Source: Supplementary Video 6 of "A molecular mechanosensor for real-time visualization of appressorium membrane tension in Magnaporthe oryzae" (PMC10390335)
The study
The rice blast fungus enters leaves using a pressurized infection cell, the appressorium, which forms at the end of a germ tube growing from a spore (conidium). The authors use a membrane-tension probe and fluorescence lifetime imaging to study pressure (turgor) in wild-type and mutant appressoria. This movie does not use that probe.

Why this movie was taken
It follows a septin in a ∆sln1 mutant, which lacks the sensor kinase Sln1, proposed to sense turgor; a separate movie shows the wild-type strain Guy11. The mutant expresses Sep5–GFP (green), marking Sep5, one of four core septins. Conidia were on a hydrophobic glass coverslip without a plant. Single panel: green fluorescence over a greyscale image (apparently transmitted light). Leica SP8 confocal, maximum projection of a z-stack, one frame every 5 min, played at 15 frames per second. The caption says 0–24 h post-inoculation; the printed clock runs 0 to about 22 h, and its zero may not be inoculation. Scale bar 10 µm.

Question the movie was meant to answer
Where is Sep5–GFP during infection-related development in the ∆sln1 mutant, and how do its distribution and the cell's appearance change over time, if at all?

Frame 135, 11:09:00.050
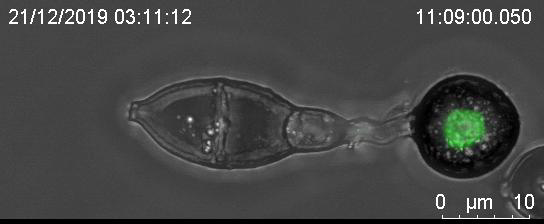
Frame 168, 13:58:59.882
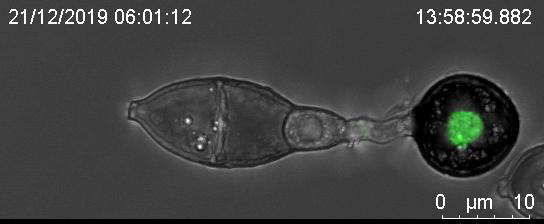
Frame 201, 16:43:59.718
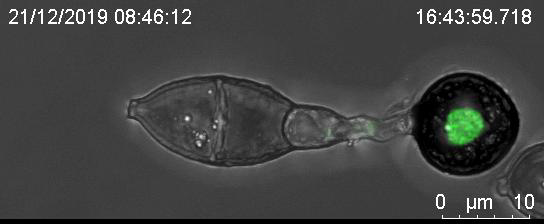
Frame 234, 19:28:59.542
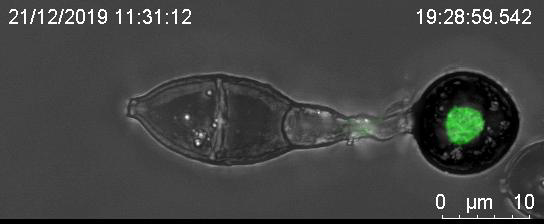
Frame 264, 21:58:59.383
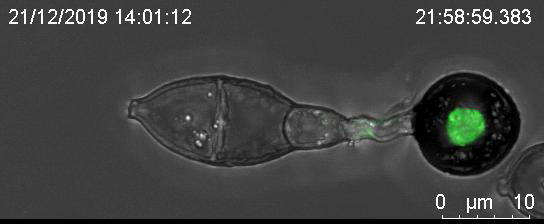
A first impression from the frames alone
The late patch keeps one fixed angular outline for hours while granules move around it, as a wall window would. Frames: from about 15:04 to the end the patch keeps much the same flattened edge, a corner facing away from the neck and a cut-off side, and its size barely changes. Nearby refractile granules regroup from frame to frame. Inference: an edge this static could be the rim of an unmelanized pore, with Sep5-rich cytoplasm seen through it. A rigid septin/actin assembly is the alternative. The two readings give opposite answers about whether Sep5 is really confined. The early disc edge (01:50 to 02:29) is already sharp while the wall is still pale, so masking cannot explain how that edge first formed.

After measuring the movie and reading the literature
Septin patch keeps its outline for hours
In the one filmed rice-blast mutant cell lacking a pressure sensor, the central septin patch keeps a fixed lopsided outline for seven hours, and it had largely taken that shape while a wider area around it still let light through, so a simple hole in the dark wall probably did not draw it.

What would decide this cannot be run here: free GFP in ∆sln1, unmelanized ∆sln1 cells, or raw basal planes. The cause of the outline is therefore untested, and all mutant statements rest on one cell.

The observation holds in 1 of 1 mutant cell. Over frames 181-264 the angular outline matches itself at r = 0.96 (rotated null 0.43), area varies by 2.5% and the residual is about 0.04 µm. Granules around the patch rearrange (0.61 to 0.21) while mask overlap stays at or above 0.925. The size had a minimum near frame 160 and regrew before settling.

The window idea is partly right. A pale zone exists and, from about frame 145, nearly coincides with the patch (pale/green 1.1-1.3); light is 67 inside and 15-34 just outside. It is not green bleed: the GFP-poor hole of wild-type rings is equally pale in 2 of 2 measurable cells. Rim Sep5 fades as the rim darkens, so some masking of faint signal is possible. In late frames alone, assembly and window cannot be separated.

Earlier frames speak against a window drawing the outline. At frame 23 light outside the disc is 0.93 of inside but GFP is 0.17, as the first reader said. The final shape was largely present by about 8.2-9.1 h (r = 0.83), when the pale zone was 1.55-2.04 times the patch area, depending on threshold. Pixels just outside the edge that still passed over 0.6 of the light carried only 3-6% of the GFP, far below a simple absorption model. Defocus or scatter could weaken that argument. A rigid scaffold is not shown: GFP texture inside the patch hardly persists.

A fixed outline is ordinary: 3 of 3 wild-type cells have one around their rings (r 0.98-1.00), enclosing 14.3-20.2 µm² against 14.1 µm² in the mutant.

The more novel reading, that the pale pore tightens onto an earlier septin border, is seen in the mutant cell but fairly clearly in only 1 of 3 wild-type cells; B and C fluctuate. I no longer offer it as a general pattern.

The paper shows this patch in Fig. 6c as aberrant localization without measuring outline or pale zone in what I read. The nearest other paper opened, PMC10881174, already describes septin disks with a defined, contracting border. What is left as new is small: the timing and persistence of one mutant patch outline.

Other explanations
(a) Window alone, Sep5-rich cytoplasm seen through an unmelanized pore: about 15%. For: late coincidence (pale/green 1.1-1.3 at threshold 0.6, frames 145-257); light 67 inside, 15-34 just outside; the pale zone fills the GFP-poor wild-type hole too (red 51-61 in hole, 48-54 in ring, 23-27 outside; late frames, 2 of 2 cells measurable). Against: points 1-3 above; and GFP is weak in the equally pale wild-type hole.
(b) Assembly plus masking of faint peripheral Sep5: about 35% as an addition to the best reading. For: rim GFP 0.19, 0.10, 0.06, 0.03, 0 as rim light goes 0.93, 0.66, 0.58, 0.50, 0.43 (frames 23, 38, 46, 53, 61). Real recruitment would look the same.
(c) Colour bleed or chroma subsampling: about 5% for the pale zone's existence (hole test); more likely for its edge sharpness within about 4 px.
(d) Repeated frames: rejected; granules move.

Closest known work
Nearest opened: PMC10390335, the source; same movie and Fig. 6c. Left as new: that the late outline stays fixed, when its shape appears, and its comparison with the pale zone, in one cell.
PMC10881174 (opened, passages): septin disks expand, contract and become rings through an F-actin ring at the disk edge, Tea1 nodes around it. Same: a disk with its own border. Differs: no ∆sln1, no wall-light comparison in passages read.
PMC11213810 (opened, passages): review; disc contracts to ring at pore; septin assembly requires Sln1-dependent turgor sensing.
PMC11808454 (opened, passages): review; septin network defines the pore and gives cortical rigidity.
PMC5542705 (opened, passages): disorganized Sep5-GFP mass in ∆noxD, likened to ∆nox2/∆noxR.
Dulal 2020/2021, Ryder 2019, Dagdas 2012 seen as citations only, not opened; they may hold the same result.

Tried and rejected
My earlier statement that the pale zone lagged in at least two of three wild-type cells failed the threshold test: only A is fairly clear. Wild-type outline shape was also tested for early appearance: r with late outline is already 0.94-0.99 from frame 40, but those discs are elongated, so that does not discriminate. First wild-type crops cut cells; cell B there is unusable; redone. A check failed, fixed in a check. A 5x5 opening left granules, so 20th-percentile maps were used. GFP texture persistence of about 0.5 fell to 0.22-0.03 after removing the edge profile. Pale, GFP-free area above the patch (34 against 67) may be defocus.

